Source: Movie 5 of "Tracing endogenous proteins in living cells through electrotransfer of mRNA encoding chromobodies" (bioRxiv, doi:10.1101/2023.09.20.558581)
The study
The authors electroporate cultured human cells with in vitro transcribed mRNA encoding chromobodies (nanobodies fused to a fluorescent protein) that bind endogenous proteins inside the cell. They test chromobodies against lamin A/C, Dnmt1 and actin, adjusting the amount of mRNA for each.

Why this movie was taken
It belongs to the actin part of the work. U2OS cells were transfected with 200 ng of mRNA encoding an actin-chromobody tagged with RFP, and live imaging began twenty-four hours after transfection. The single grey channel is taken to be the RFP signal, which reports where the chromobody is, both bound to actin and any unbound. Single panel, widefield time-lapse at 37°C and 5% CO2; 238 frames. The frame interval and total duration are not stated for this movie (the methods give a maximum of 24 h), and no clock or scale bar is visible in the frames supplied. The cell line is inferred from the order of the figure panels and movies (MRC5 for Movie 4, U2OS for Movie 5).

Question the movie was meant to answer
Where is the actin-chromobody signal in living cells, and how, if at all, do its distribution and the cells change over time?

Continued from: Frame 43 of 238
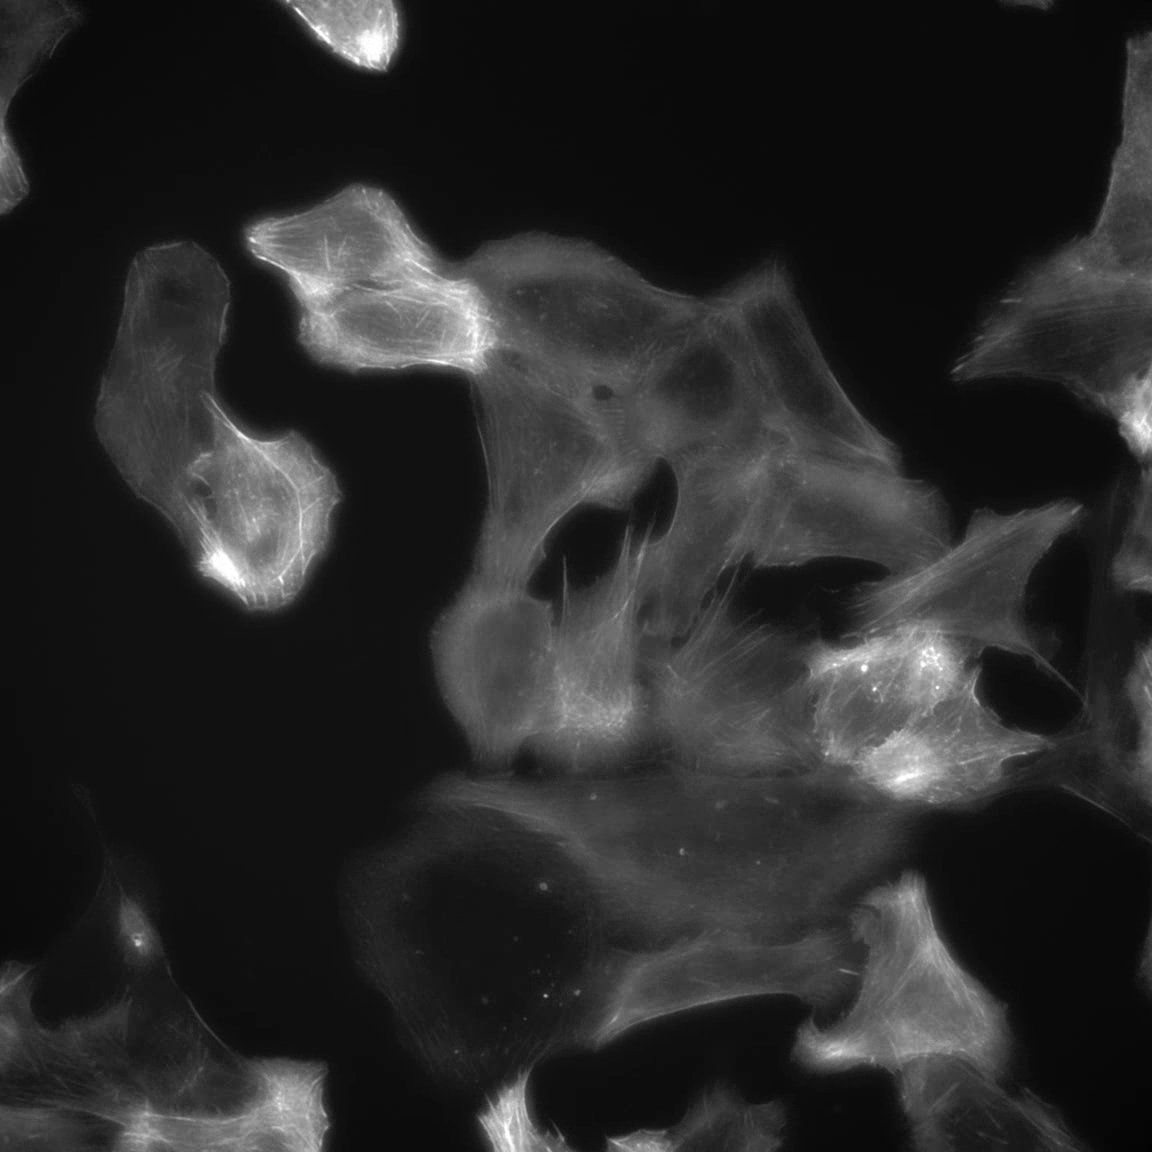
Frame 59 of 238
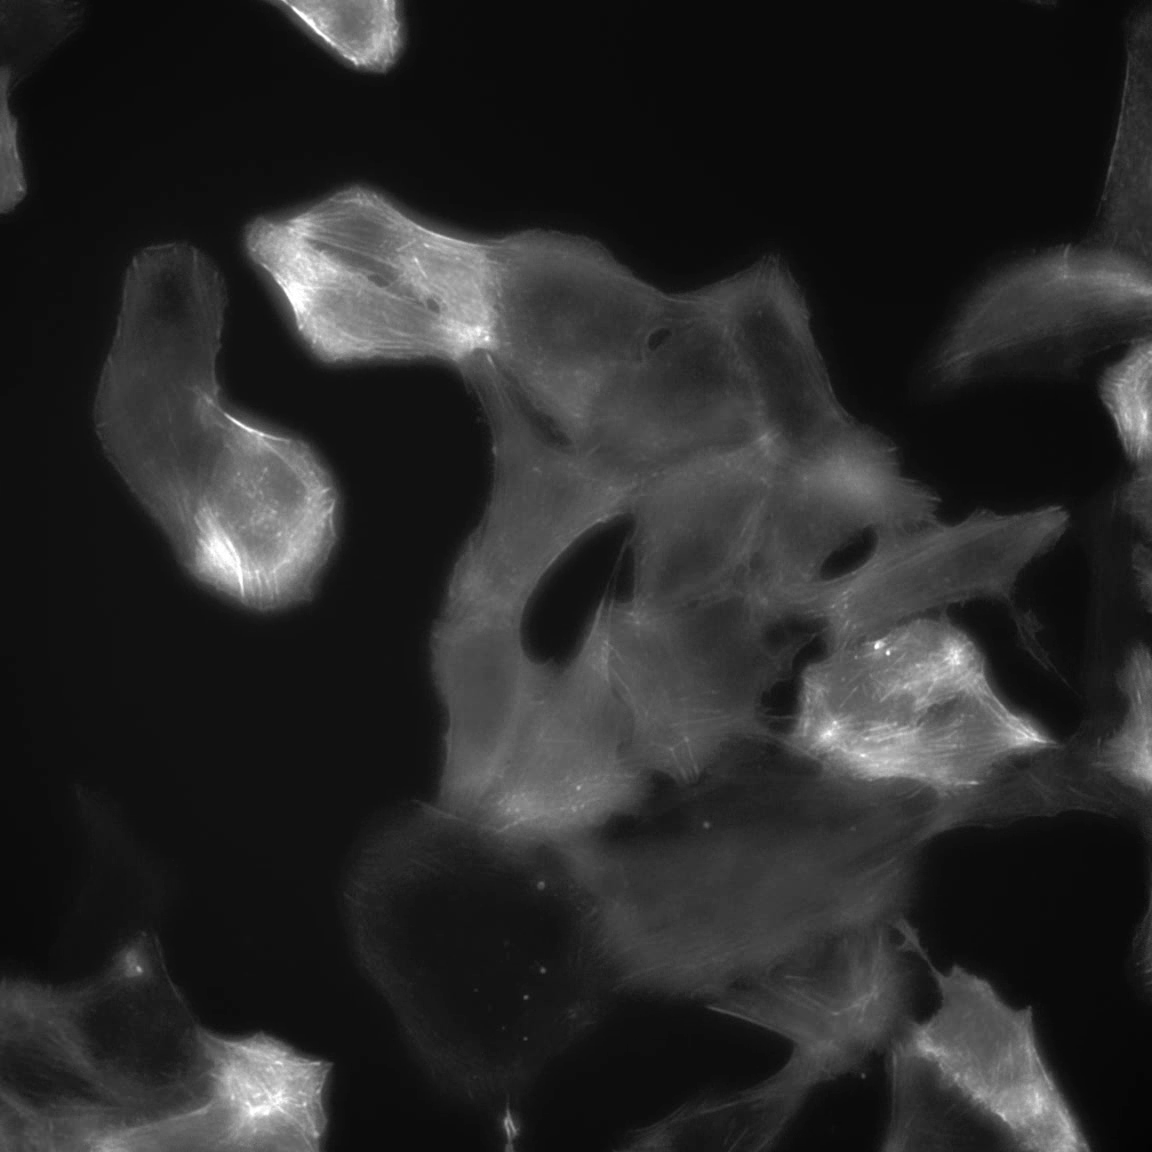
The lower cells are moving apart, and a neighbour takes up the space one of them leaves. The fan-shaped cell quickly lets go of its lower corner, narrows into a lengthwise-fibred body and crawls away, drawing its upper tip into a thin strand. The elongated cell beside it widens toward that space; its far end then detaches and its taut edge bundle breaks up into several short fibre arrays, probably as tension is redistributed among new adhesions.

The fibre-rich central cell draws in most of its rear spikes while short streaks and dots gather at its front, probably adhesion-linked actin. It and its neighbour advance as the giant cell's upper border recedes, clearly separating the giant cell from the dim one.

A gap opens between the puncta-bearing cell and its right-hand neighbour by frame 46, showing that the parallel bundles along the lower side belong to the neighbour. The gap largely closes by 53, leaving a small slit and two overlapped cells that are easily read as one. In the bright pair the waist fills out, but a slit along the seam still suggests two cells. Slight defocus now softens fibres, so fainter bundles need not mean disassembly.

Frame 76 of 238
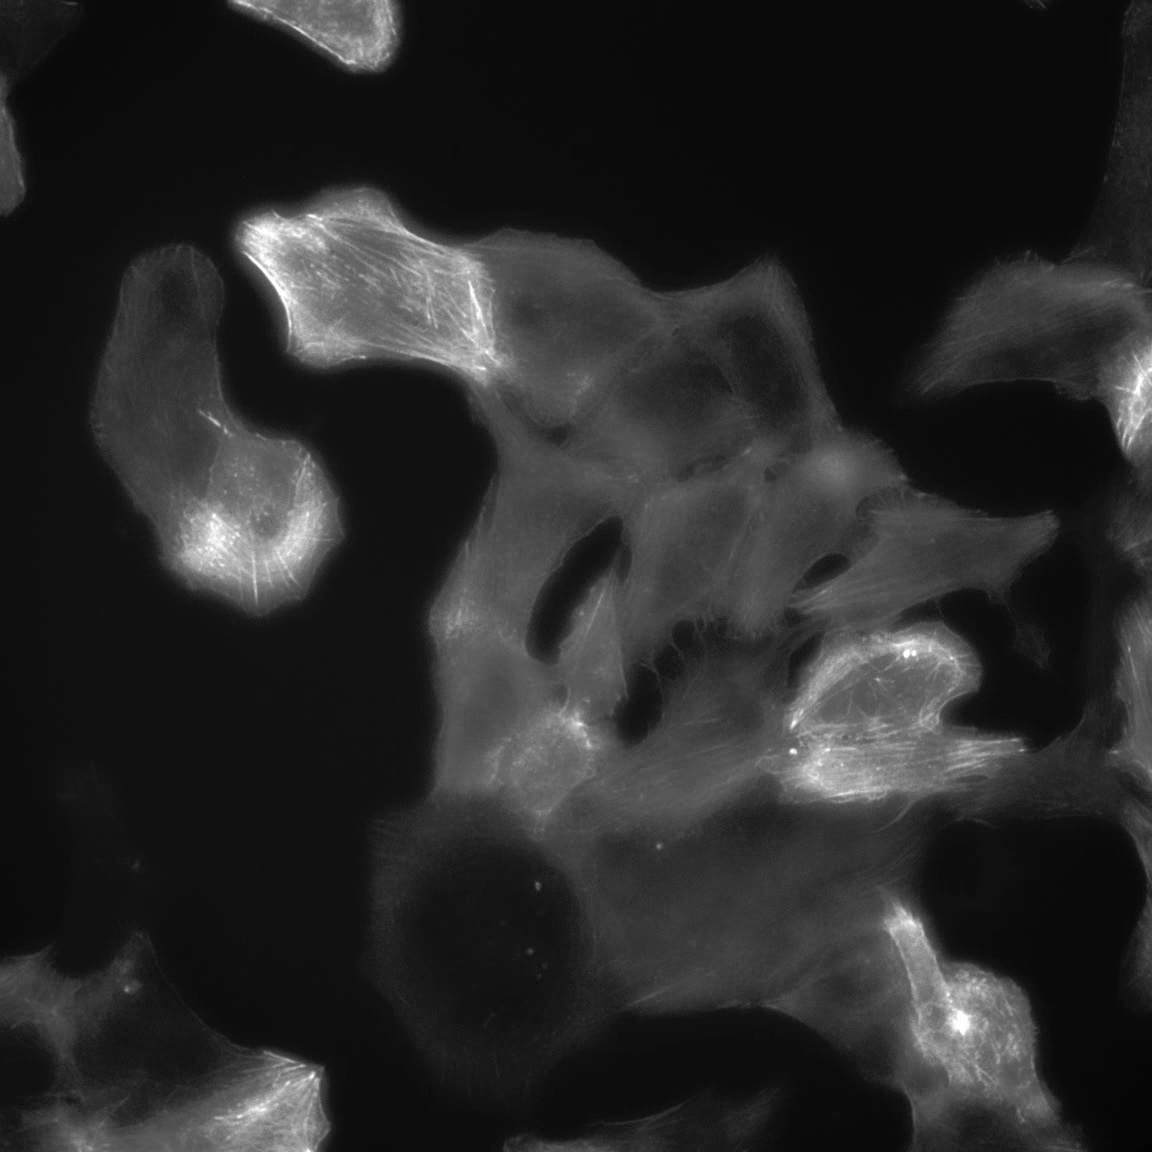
Two cells now leave the adherent state and divide almost in step. The fan-shaped cell goes first: it gives up its spread shape and fibres between frames 62 and 63, rounds on a thin retraction fibre, and is two-lobed by 68, with actin-chromobody strongest between the lobes. The fibre-rich central cell lets go at 65, draws into a teardrop and then a sphere, and splits into two touching lobes by 70. Fibres are lost in the glare, largely because a rounded cell puts more chromobody in the widefield light path.

Both pairs of daughters respread with a bright focus between them. This fits mitotic rounding, then cytokinesis by an actomyosin ring and probably actin around the closing bridge. So actin-chromobody-expressing cells can complete cleavage. The fan-shaped cell's products flatten into an arm and a broader body.

Neighbours refill the gap above the giant cell; central cells retract, leaving thin strands. The puncta-bearing cell takes on a smooth, actin-rimmed oval outline while its right-hand neighbour, carrying the persistent parallel bundles, pulls away along their common edge. With focus restored, fibres cross the bright pair's former seam, as overlapping cells could also show.

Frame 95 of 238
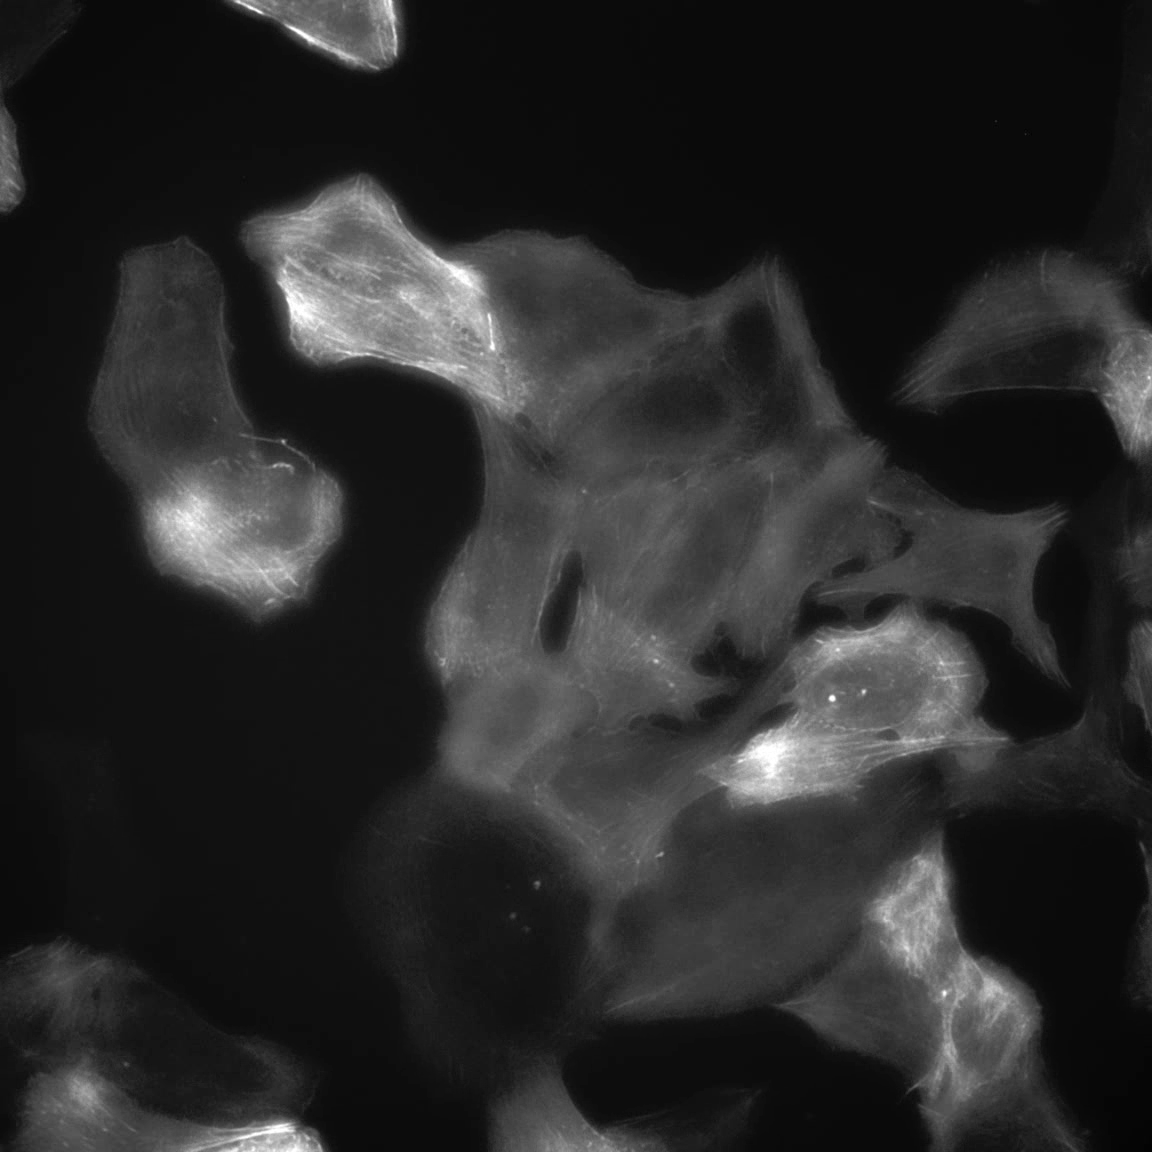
The fan-shaped cell's two daughters first draw together and then crawl apart. The arm is pulled in, the pair briefly compacts into a bright mesh, and two actin-rich masses then separate. They remain joined by a narrow waist with bright strands and a small focus, probably a residual bridge and the actin of their contact.

The right-hand neighbour of the puncta-bearing cell keeps its parallel bundles, and small gaps along its edge mark where the two cells meet. Its far end tapers to a thin strand while its other end pushes over the giant cell. Chromobody then concentrates at that leading end, from denser actin or thicker cytoplasm. Within the puncta-bearing cell, two puncta travel inward from the actin-rich rim onto the dim oval, probably over the nucleus, favouring mobile vesicles or aggregates.

Cells around the first division spread into the gaps above the giant cell, and one sends a wedge down between it and the dim cell. To their right, a cell extends a second arm, and a concave actin-lined edge forms between its anchors, consistent with renewed tension.

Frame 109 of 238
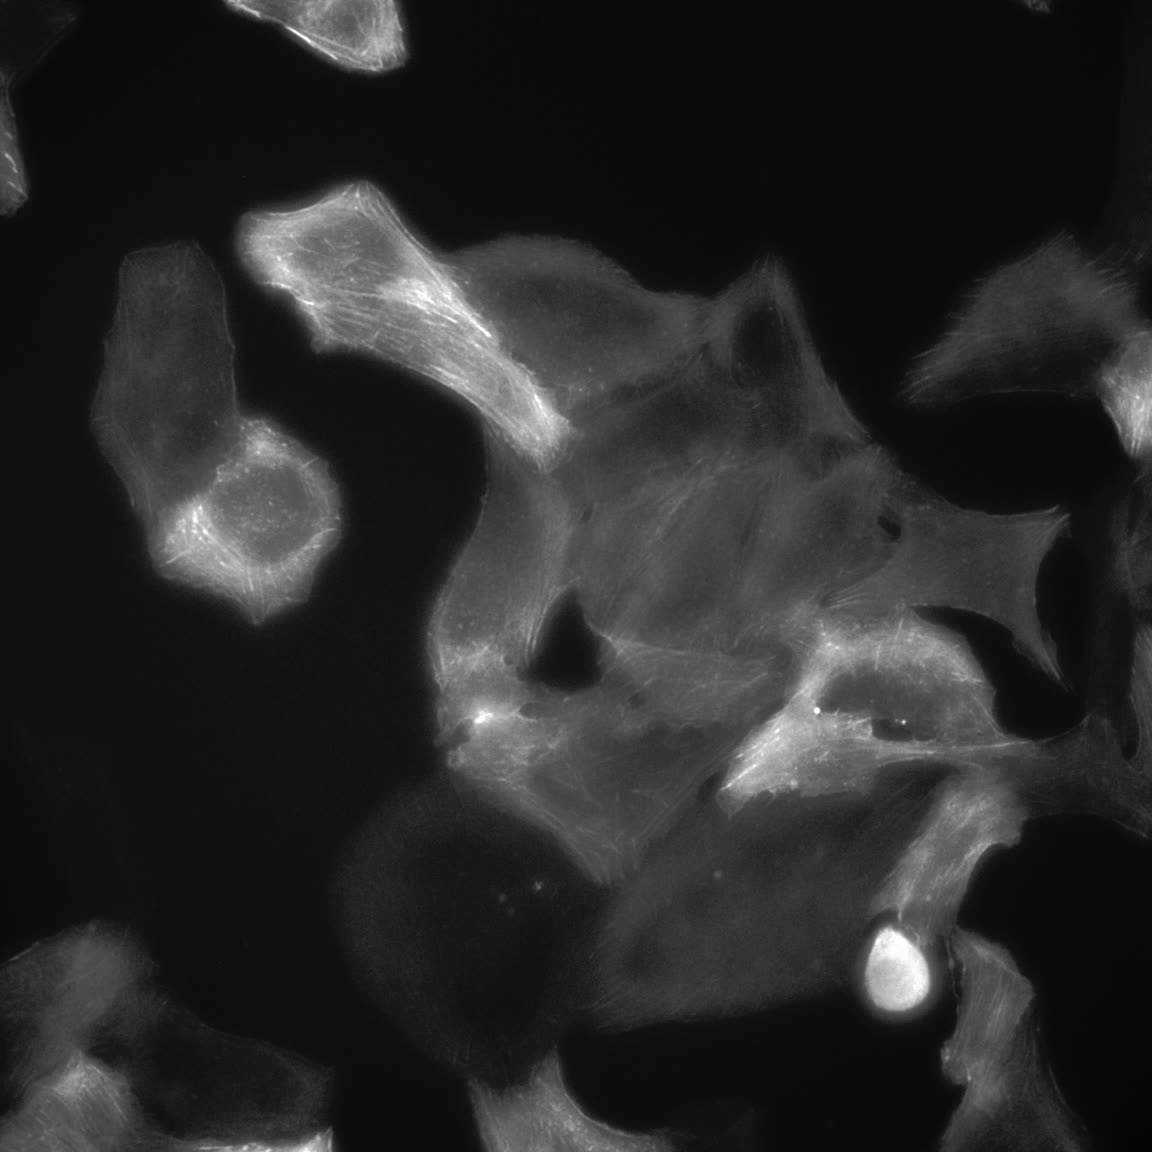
Another cell at the cluster's edge, just above the very dim cell, divides. It rounds abruptly into a bright sphere by frame 98, holds that shape to 104, then becomes two touching lobes and quickly respreads around a bright focus. This repeats the earlier divisions and fits mitosis followed by cytokinesis. Its rounding widens the nearby gap, which its neighbours do not yet fill.

The fan-shaped cell's daughters separate as their bright connecting strands disappear. The dimmer cell beside them pulls in its pointed arm, then suddenly becomes a compact bright body with a thin tether. Mitotic entry is likely, but detachment or death remains possible.

The neighbour of the puncta-bearing cell spreads its concentrated leading patch into a broad fan behind which tapering bundles reach back to its old anchor. A dark gap opens between those bundles and the puncta-bearing cell, whose actin-rich arc borders a dim oval, probably its nucleus. The bright pair farther up narrows and pushes along its neighbours, fibres aligning lengthwise, consistent with directed traction.

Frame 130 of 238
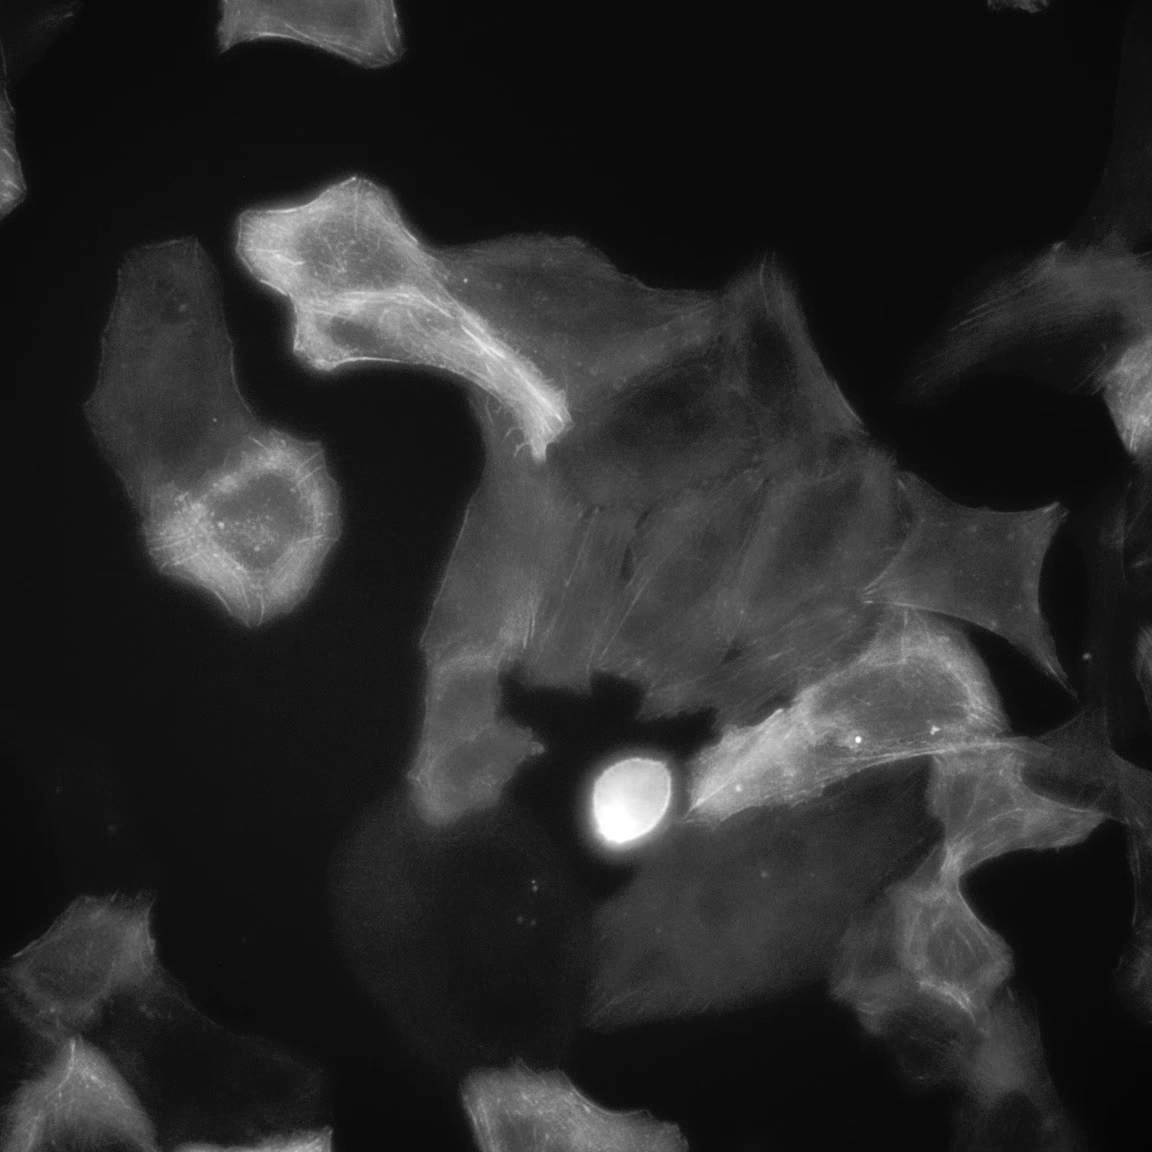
The cell that had just rounded beside the giant cell completes a division: it pinches into two lobes at frame 113, then quickly flattens around a bright focus, probably actin at the closing bridge. This rules out death or simple detachment. A cell at the lower left follows almost the same course, rounding, becoming two-lobed and respreading.

The wedge-shaped cell between the giant and dim cells then balls up abruptly. Neighbours had just sealed the nearby gap; its withdrawal opens a larger one, exposing ragged margins where the central cells' lengthwise fibres end. Mitotic rounding is likely, but its outcome is unseen. To its left, the earlier daughters' bright focus disappears as they flatten, consistent with the bridge maturing or resolving.

The gap between the puncta-bearing cell and its neighbour closes as both spread back into contact, so their separation was brief. The neighbour keeps pushing its actin-rich front farther over the giant cell.

The bright upper pair again shows an actin-lined boundary between two dark ovals, probably nuclei, as expected of two overlapping cells.

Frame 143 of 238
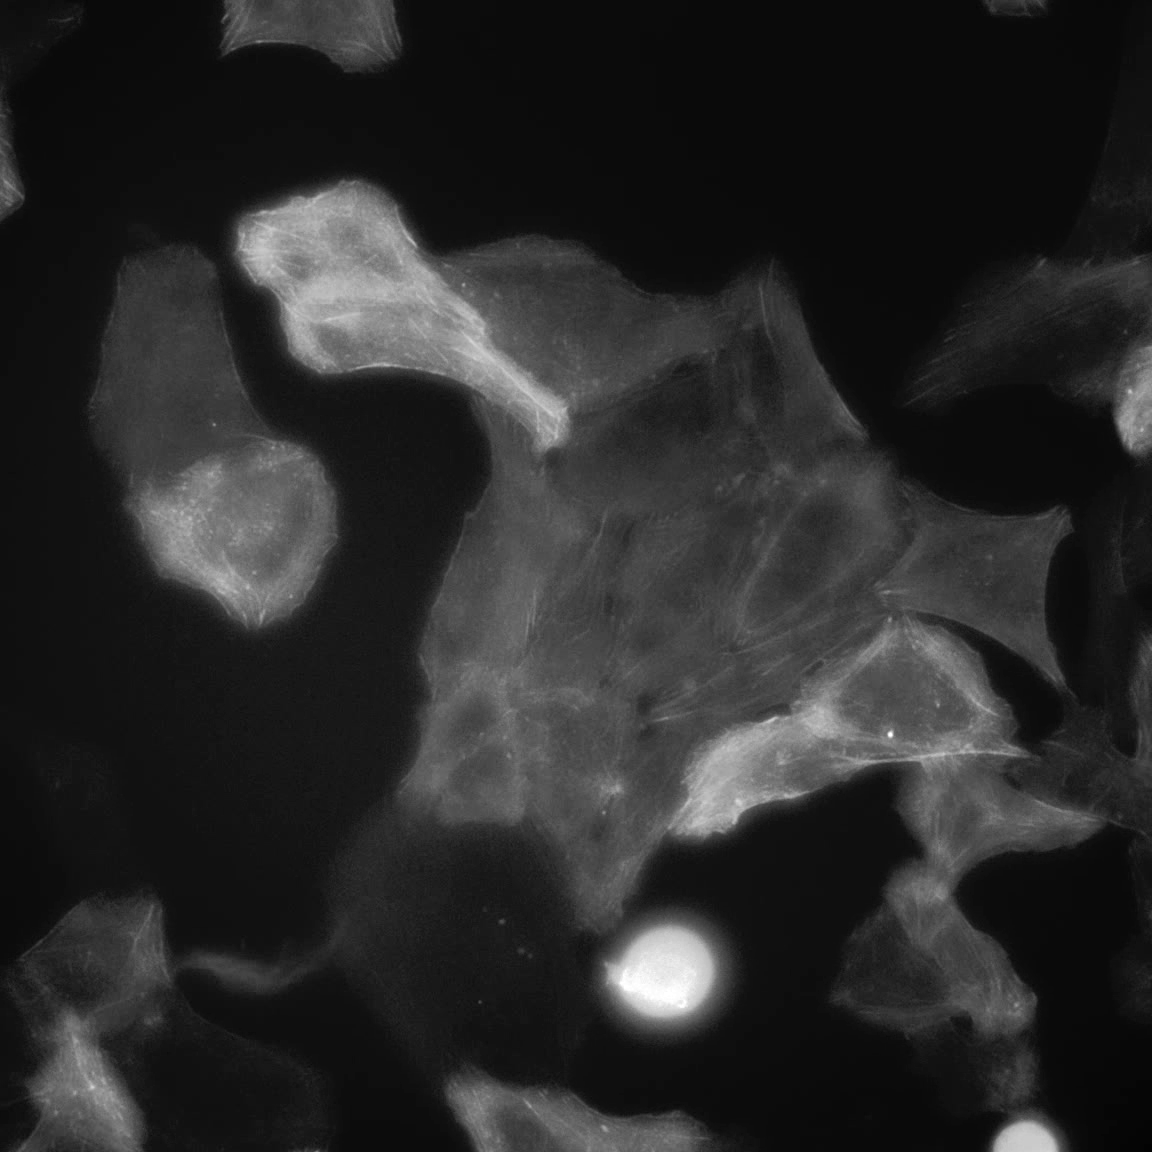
The giant cell abruptly abandons its spread shape: still flat at frame 137, with two dark ovals side by side that are probably nuclei, it is a bright teardrop two frames later and then a large sphere with a small tag toward the dim cell. Mitotic rounding is likely, with adhesions released and cortical tension rising, but detachment or death is not excluded. Two nuclei would make it a polyploid cell. It now outshines most neighbours, so its earlier dimness largely reflected a thin layer of chromobody rather than little probe. Another cell at the lower right edge also rounds and stays spherical.

The wedge-shaped cell divides. It stays spherical until 134, is clearly two-lobed at 135, and respreads around a bright focus that soon fades, as expected for actin around a closing bridge. Its flattened daughters and the neighbours above seal the gap.

The neighbour of the puncta-bearing cell does not collapse when the giant cell beneath its front leaves. Its front becomes blunt and actin-rich while its taut lower bundle persists, so it probably has its own substrate adhesions.

